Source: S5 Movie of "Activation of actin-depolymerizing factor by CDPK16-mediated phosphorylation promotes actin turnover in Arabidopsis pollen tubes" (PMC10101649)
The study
The authors study how a calcium-dependent protein kinase, CDPK16, and an actin-depolymerizing factor, ADF7, relate to actin filament behaviour in Arabidopsis pollen. Alongside work in pollen, they test the purified proteins on single actin filaments on glass.

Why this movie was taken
It is the actin-alone condition, without ADF7 or CDPK16, in a set of four movies (actin alone, with CDPK16, with ADF7, with both). Actin purified from rabbit skeletal muscle, 50% labelled with Oregon Green 488 and shown in greyscale, was put as preformed filaments (150 nM) in a flow cell coated with N-ethylmaleimide-myosin; unbound filaments were washed away. Bright lines are actin filaments, seen by total internal reflection fluorescence microscopy, which lights only a thin layer near the glass. There are no cells. Single panel, one frame every 3 s, 100 frames, printed clock 0 to 297 sec; made for playback at 5 frames per second. Scale bar 10 µm.

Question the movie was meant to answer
What, if anything, happens to the number, length, continuity and position of the actin filaments over about 5 min with no added protein?

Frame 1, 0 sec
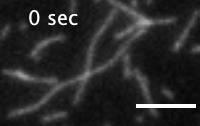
Actin filaments are two-stranded helical polymers of ATP-binding actin, with a faster-exchanging barbed end and a slower pointed end. Subunits hydrolyse their ATP after assembly, so preformed filaments are probably mostly ADP-actin, the form ADF/cofilin proteins generally prefer. NEM-treated myosin grips filaments but cannot cycle through its power stroke, so it tethers them to the glass without driving them along.

With unbound filaments washed out and no actin supply described, little regrowth is expected. In other work, free ADP-actin barbed ends in plain buffer lose about 2-6 subunits per second, or roughly 2-5 µm in 5 min, while pointed ends lose far less and breaks are rare (PMC5505869, PMC3181223). Surface contact or leftover monomer can slow that loss. This run measures the baseline against which severing or end loss with ADF7, CDPK16 or both can be judged.

At the start, the population is mixed: short pieces of a few µm lie among longer filaments, one tracing a continuous path of more than 20 µm. Most are smooth and unbroken at this resolution, and several are gently curved, consistent with semiflexible polymers pinned at multiple points. Filaments cross near the middle and converge at a brighter junction, probably through overlap or side-by-side contact, since no crosslinker or branching factor was added. A narrow break or offset between two segments below that junction already exists, so it cannot be counted later as a new cut.

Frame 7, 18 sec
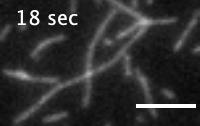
The tethered filaments are fluctuating thermally rather than being cut or shortened. The lower free end of the crossing filament, a tail of roughly 5 µm, swings back and forth and ends about 1.7 µm from where it began, while its crossing point stays put. The long filament's curved lower-left tail straightens within the first 3 s and stays nearly straight. Actin's persistence length is about 10 µm in other work, so bends of this size are expected where NEM-myosin attachments are sparse; fixed crossings and reversing motion argue against myosin-driven sliding.

The pre-existing offset below the junction looks wider at 18 sec, probably because its separate ends move independently. A small actin spot appears beside the short junction arm at 15 sec and remains at 18 sec. Since that arm keeps its length, the spot is probably a short fragment landing from solution, not a severing product. No filament shows a clear new break or measurable end loss.

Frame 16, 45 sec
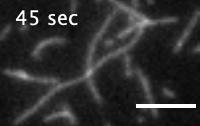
The actin filaments keep flexing about their NEM-myosin tethers, with no clear severing or end loss. The crossing filament's free tail swings through vertical to the opposite side by 27 sec, its tip ending about 2.5 µm from its 18 sec position, while its crossing stays fixed. The isolated short filament straightens at 30 sec and is strongly curved again by 45 sec, so it survives repeated bending. The long filament bows more below the junction at 45 sec but stays continuous, probably because slack moves between sparse attachments.

Near the lower edge, a second segment appears beside a short filament at 24 sec; by 45 sec the two form one hooked outline. A mobile filament has probably entered the evanescent field and touched or overlapped its neighbour; annealing cannot be inferred from contact alone. The old offset narrows again, so its earlier widening reflected movement, not progressive loss. The landed spot stays put, as an attached fragment would.

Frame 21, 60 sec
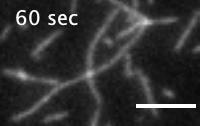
The actin filaments are still being rearranged by thermal motion, which brings ends together and apart without visible severing. The mobile filament near the lower edge leaves its short neighbour between 48 and 51 sec, and the neighbour remains a roughly 4 µm piece. The earlier hook was therefore reversible contact or overlap, not annealing.

At 51 sec a segment, probably that same filament, meets the crossing filament's free tail at a sharp bend. A faint gap shows at 54 sec, but by 57-60 sec the two look continuous while the lower part keeps swinging. Actin can anneal end to end in other work; whether these ends have bonded or only overlap depends on whether they stay together. The apparent lengthening is too abrupt for subunit addition, especially without a described monomer supply.

The isolated filament straightens by 51 sec about a fixed lower end, and the long filament's bow relaxes; both stay unbroken, as elastic recoil between sparse tethers predicts.

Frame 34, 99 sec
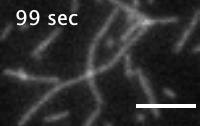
The filaments keep storing and releasing bending energy without losing continuity. The isolated filament bends one way at 72 sec, straightens, curves the other way at 87-96 sec, with its free end displaced by about 2 µm, and is straight again at 99 sec. Its lower end stays put. It shows no break and no evident end loss, so repeated bending neither cuts it nor visibly strips its ends.

The segment that met the crossing filament's tail has stayed with it for about 48 s. The pair dims at the joint at 66 sec, curves smoothly at 72-78 sec, dims there again at 90 sec, then kinks as the lower part swings about 1.5 µm sideways by 99 sec. Moving together keeps annealing possible, but the recurring weak spot and the kink also fit abutting ends, a hinge or a tether.

The long filament's lower tail bows briefly at 81 sec, recovers, and bows the same way at 99 sec. The neighbour that seemed to branch from it now ends just beside it, indicating contact. The old offset widens and closes again, as independent ends would.

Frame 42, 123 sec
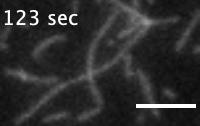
The actin filaments remain intact while thermal motion bends them harder. The isolated filament is straight until 102 sec, is strongly curved by 105 sec and stays arched to 123 sec. Its lower end stays put, and no break appears along it. A bend held for about 18 s is much like the arc it kept through the first 27 sec and regained at 33-45 and 87-96 sec. Returning to one shape suggests that its free end catches a particular myosin tether, although an intrinsic preference for that curve is possible.

The lower segment on the crossing filament's tail swings back and forth, then folds sideways at 123 sec, bringing its free end into view about 4 µm past the joint. The pair has stayed together for over a minute, but so tight a bend would be costly for uniform actin with a roughly 10 µm persistence length. This favours a hinge-like contact or a tether at the bend over a seamless annealed joint, without excluding annealing.

A spot beside the left-edge filament appears at 108 sec and persists, with a dim stretch often visible between the two; it is either a landed fragment or part of a filament outside view. All filaments dim and blur together at 123 sec, so focus, not subunit loss, explains it.

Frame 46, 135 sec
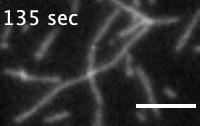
The bent actin filaments recoil elastically, still without a clear new break. The isolated filament keeps its arc at 126 sec but is straight by 129 sec. Such abrupt release fits a free end slipping from a weak surface contact, though thermal fluctuation alone could do it. Until 132 sec its lower end carries a faint, blurred extension; by 135 sec this is gone, the lower end is brighter and the filament stands more steeply. Probably the loose lower tip settled onto a tether and changed the pivot. Its upper end now runs under the clock, so a small length change there cannot be judged.

The segment on the crossing filament's tail partly unfolds at 126 sec, refolds at 129 sec, then swings down by 132 sec and leaves the field. The bend point hardly moves, and no brighter overlap appears there. A tether at the bend, or a weak flexible joint, therefore looks likelier than a long overlap; annealing remains unresolved.

The filaments regain brightness at 126 sec, confirming that the dimming was optical. The landed spot beside the short junction arm fades by 135 sec, perhaps through bleaching or detachment.

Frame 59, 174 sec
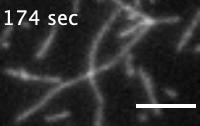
The actin filaments keep exploring bent shapes and recoiling, and no filament shows a lasting new gap. The segment joined to the crossing filament's tail folds at 138-141 sec, turning roughly a right angle with its free end in view about 4 µm past the joint. It swings straight down by 147 sec, kinks at 150-156 sec, folds fully again at 159 sec and is extended at 168 sec. The fold recurs at one nearly fixed point, while the tail above stays fairly straight. Ordinary actin would spread such a bend over micrometres, so a locally weak joint, probably held near a tether, fits better than seamless annealing. The segment has not come off or visibly shortened.

The long filament's lower tail flicks sideways at 171 sec, its tip moving nearly 2 µm, and is back by 174 sec, still continuous. It briefly regains the bow it had at 0 sec.

The isolated filament leans one way at 141-144 sec, back at 147-162 sec, over again at 165-171 sec, and is straight at 174 sec. These swings are smaller than before and never reach its earlier arc, as expected if its lower end is now held more firmly.

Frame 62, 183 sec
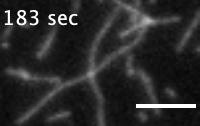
The actin filaments keep trading slack between tethers, with no lasting break or measurable shortening. The long filament bows about 1 µm sideways between its crossing and the bright junction at 180-183 sec, turning sharply just below the junction, yet stays continuous. Its lower tail straightens by 183 sec, as if slack had redistributed past a loosely held point, though independent fluctuation of each stretch would look the same.

The segment joined to the crossing filament's tail shows a faint gap at the joint at 177 sec, folds sideways at 180 sec, and by 183 sec runs straight down in a smooth curve. Its lower part swings back nearly 3 µm in that last 3 s. Because the gap closes at once and the partners have stayed together for about two minutes, it is not severing; a flexible joint still fits best.

At the old offset, the lower filament bends toward its neighbour until their ends nearly touch at 183 sec, which again shows contact without evidence of annealing.

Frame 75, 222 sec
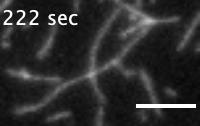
The actin filaments make new contacts as they fluctuate, but none shows a lasting new break. At the old offset, the short upper filament stays nearly upright until 207 sec; by 210 sec its upper end has swung nearly 3 µm to meet the long filament, and it is still there at 222 sec. Its lower end barely moves, as expected for a piece tethered there. The long filament loses its sideways bow and bends at the meeting point by 216-222 sec, so contact may be holding it, though slack could settle there by chance. With no Arp2/3 complex added, this branch-like shape is probably touching or overlap.

The long filament's lower tail changes abruptly in the same 3 s: nearly straight at 207 sec, it is bowed by 210 sec with its tip about 1 µm aside, and it keeps that shape to 222 sec. It visited this shape for one frame at 171 sec; holding it now suggests a new tether near the tip.

The segment joined to the crossing filament's tail folds at 192, 207-210 and 216 sec, each time exposing its end about 4 µm past the joint, so it has not measurably shortened. By 222 sec it hangs down with a faint gap at the joint; since its partner stays in place and earlier gaps were brief, severing cannot yet be inferred.

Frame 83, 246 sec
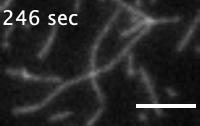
The branch-like contact comes apart, and the actin filaments separate intact. The short upper filament at the old offset is upright again by 228 sec, its upper end nearly 3 µm from where it met the long filament. It stays upright to 246 sec at about 3.5 µm, the same length as before. Its lower end again acts as the pivot. The long filament's bend at the meeting point has smoothed by 228-231 sec, supporting the idea that the touch was holding it there, though chance redistribution of slack remains possible. Release within about 20 s fits weak contact rather than a stable branch. The brief loss of focus at 225 sec hides the moment of separation. The long filament's lower tail keeps its bow, so that change did not depend on the contact.

The joint in the crossing filament's tail is still dim at 231 sec, looks joined at 234 sec, shows a gap at 237 sec and narrows again by 240-246 sec, so there is no lasting separation. The weak spot is dimmer than the filament on either side, which argues against overlapping partners and against a seamless anneal. The lower segment swings nearly 2 µm until 237 sec, then keeps nearly one direction from 240 to 246 sec.

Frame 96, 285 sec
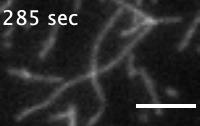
The tethered actin filaments continue to flex, and a mobile filament makes another contact. By 285 sec a bright segment, absent at 282 sec, reaches up from beyond the lower edge and meets the short filament there. The short filament is close to its earlier 4 µm length, so a loosely held neighbour has probably swung into the evanescent field, much as at 24 sec; growth or branching would not be so abrupt.

The long filament's lower tail keeps its bow until about 270 sec, then relaxes, mostly by 285 sec, its tip swinging back about 1 µm without shortening. The segment on the crossing filament's tail, which earlier swung widely, stays in nearly the same curve throughout, so its far part has probably caught a tether. Even so, a dim gap shows at its joint at 270-276 sec and is hard to see by 282 sec. The weak point therefore persists without large swings, and the partners stay aligned. At the old offset, the two ends touch again by 285 sec.

The left-edge filament and its neighbouring spot look joined at 264-270 sec and separate at 273 sec. Dim stretches between them have come and gone since the spot appeared, so this is contact or focus varying, not a new cut.

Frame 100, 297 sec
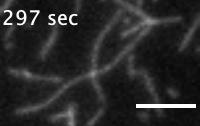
Over the full 5 min, the tethered actin filaments have kept bending and touching without clear severing or obvious end loss, the baseline for the runs with ADF7 and CDPK16. The mobile filament at the lower edge reaches about 3 µm farther in at 288 sec, tilts as it draws back by 294 sec, and lies beside its short neighbour again at 297 sec. A change this quick and reversible means that its visible length varies as it moves across the field edge or the evanescent layer, not by growth or loss of subunits.

The short neighbour measured about 4.0 µm at the start and about 3.8 µm at 270-282 sec. That small difference, near the optical limit, allows less than about 0.5 subunit per second from both ends together, well below the 2-6 per second reported for free ADP-actin barbed ends (PMC5505869, PMC3181223). Surface contact or leftover monomer may be steadying the ends, a guess this movie cannot test.

The long filament's lower tail curls sideways again by about 1-2 µm through 294 sec, then partly relaxes, still continuous. At the old offset, the ends part at 288-291 sec and meet again by 297 sec. The segment on the crossing filament's tail stays aligned with its partner, though the joint dims again at 288 and 294-297 sec; whether they annealed remains unresolved. Changes outside the field cannot be excluded.

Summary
Actin filaments are semiflexible polymers. NEM-myosin holds them to the glass without driving them, while thermal motion bends the stretches between attachments. At 0 sec the field holds pieces of a few µm among longer filaments, one over 20 µm long. Over 297 sec the filaments bend and recoil repeatedly without clear severing. The isolated filament returns to one arc (0-27, 33-45, 87-96 and 105-126 sec), then from 135 sec stands more steeply and swings less, as if its lower end had gained a firmer hold. From 51 sec a mobile segment meets the crossing filament's tail and stays with it to the end, folding repeatedly at one point until about 216 sec and holding one curve from 240 sec. The long filament's lower tail switches to a bowed shape between 207 and 210 sec and mostly keeps it. Other contacts are reversible: the short filament at the old offset touches the long filament from 210 sec and is free by 228 sec, and a mobile filament meets its neighbour at the lower edge at 24-48 sec and again from 285 sec. All filaments also shift together by about 0.8 µm, which is stage drift.

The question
With no added protein, filament number, length and continuity stay largely stable for 5 min. The long filament and the crossing filament above its joint are continuous at 0, 60, 135, 222 and 297 sec. The short lower filament measures about 4.0 µm early and 3.8 µm late, near the optical limit. Free ADP-actin barbed ends in other work would lose roughly 2-5 µm in this time (PMC5505869, PMC3181223), so loss that fast did not occur at its ends. Apparent additions come from arrival, contact or possible annealing (15, 51, 108, 285 sec). Gaps at the tail joint (54, 66, 177, 222, 237, 270-276 sec) never lead to separation; the left-edge spot shows gaps that come and go after it appears at 108 sec. Free ends move by micrometres, but anchored points do not slide clearly beyond the shared drift. In the companion ADF7 run a long filament parts near the end and its pieces move apart, so such imaging does reveal severing. The movie answers clearly for frequent severing or rapid end loss, but only partly for slow subunit loss, given optical resolution, ends outside view and one field.

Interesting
1. The joint on the crossing filament's tail persists for about four minutes, yet folds sharply at nearly one point and is usually dimmer than its flanks (a minimum near 60% of flank brightness, against about 80% in a continuous stretch of the same filament). This argues against overlap, which should be brighter, and favours abutting ends sharing a tether, or a weak or tilted end-to-end anneal. I am confident that the association lasts, but not of its nature. Mixing filaments labelled in two colours and washing with flow would separate these options.

2. The filament left of the crossing carries a brighter stretch from 0 to 297 sec, while the rest of it stays thinner and dimmer. A short second filament lying alongside is moderately likely; uneven labelling or closer approach to the glass is possible. Stepwise photobleaching and varying the illumination depth would test this.

3. Some ends swing widely while others act as fixed pivots, and three (isolated filament, tail segment, long filament's tail) become less mobile or settle into a held shape partway through, so tether number and spacing probably set where filaments bend and may increase with time. In other work cofilin severs bent regions more efficiently (PMC10111394), so tether density could affect the ADF7 runs. This is a guess about those runs; titrating NEM-myosin and mapping breaks against pivots would test it.

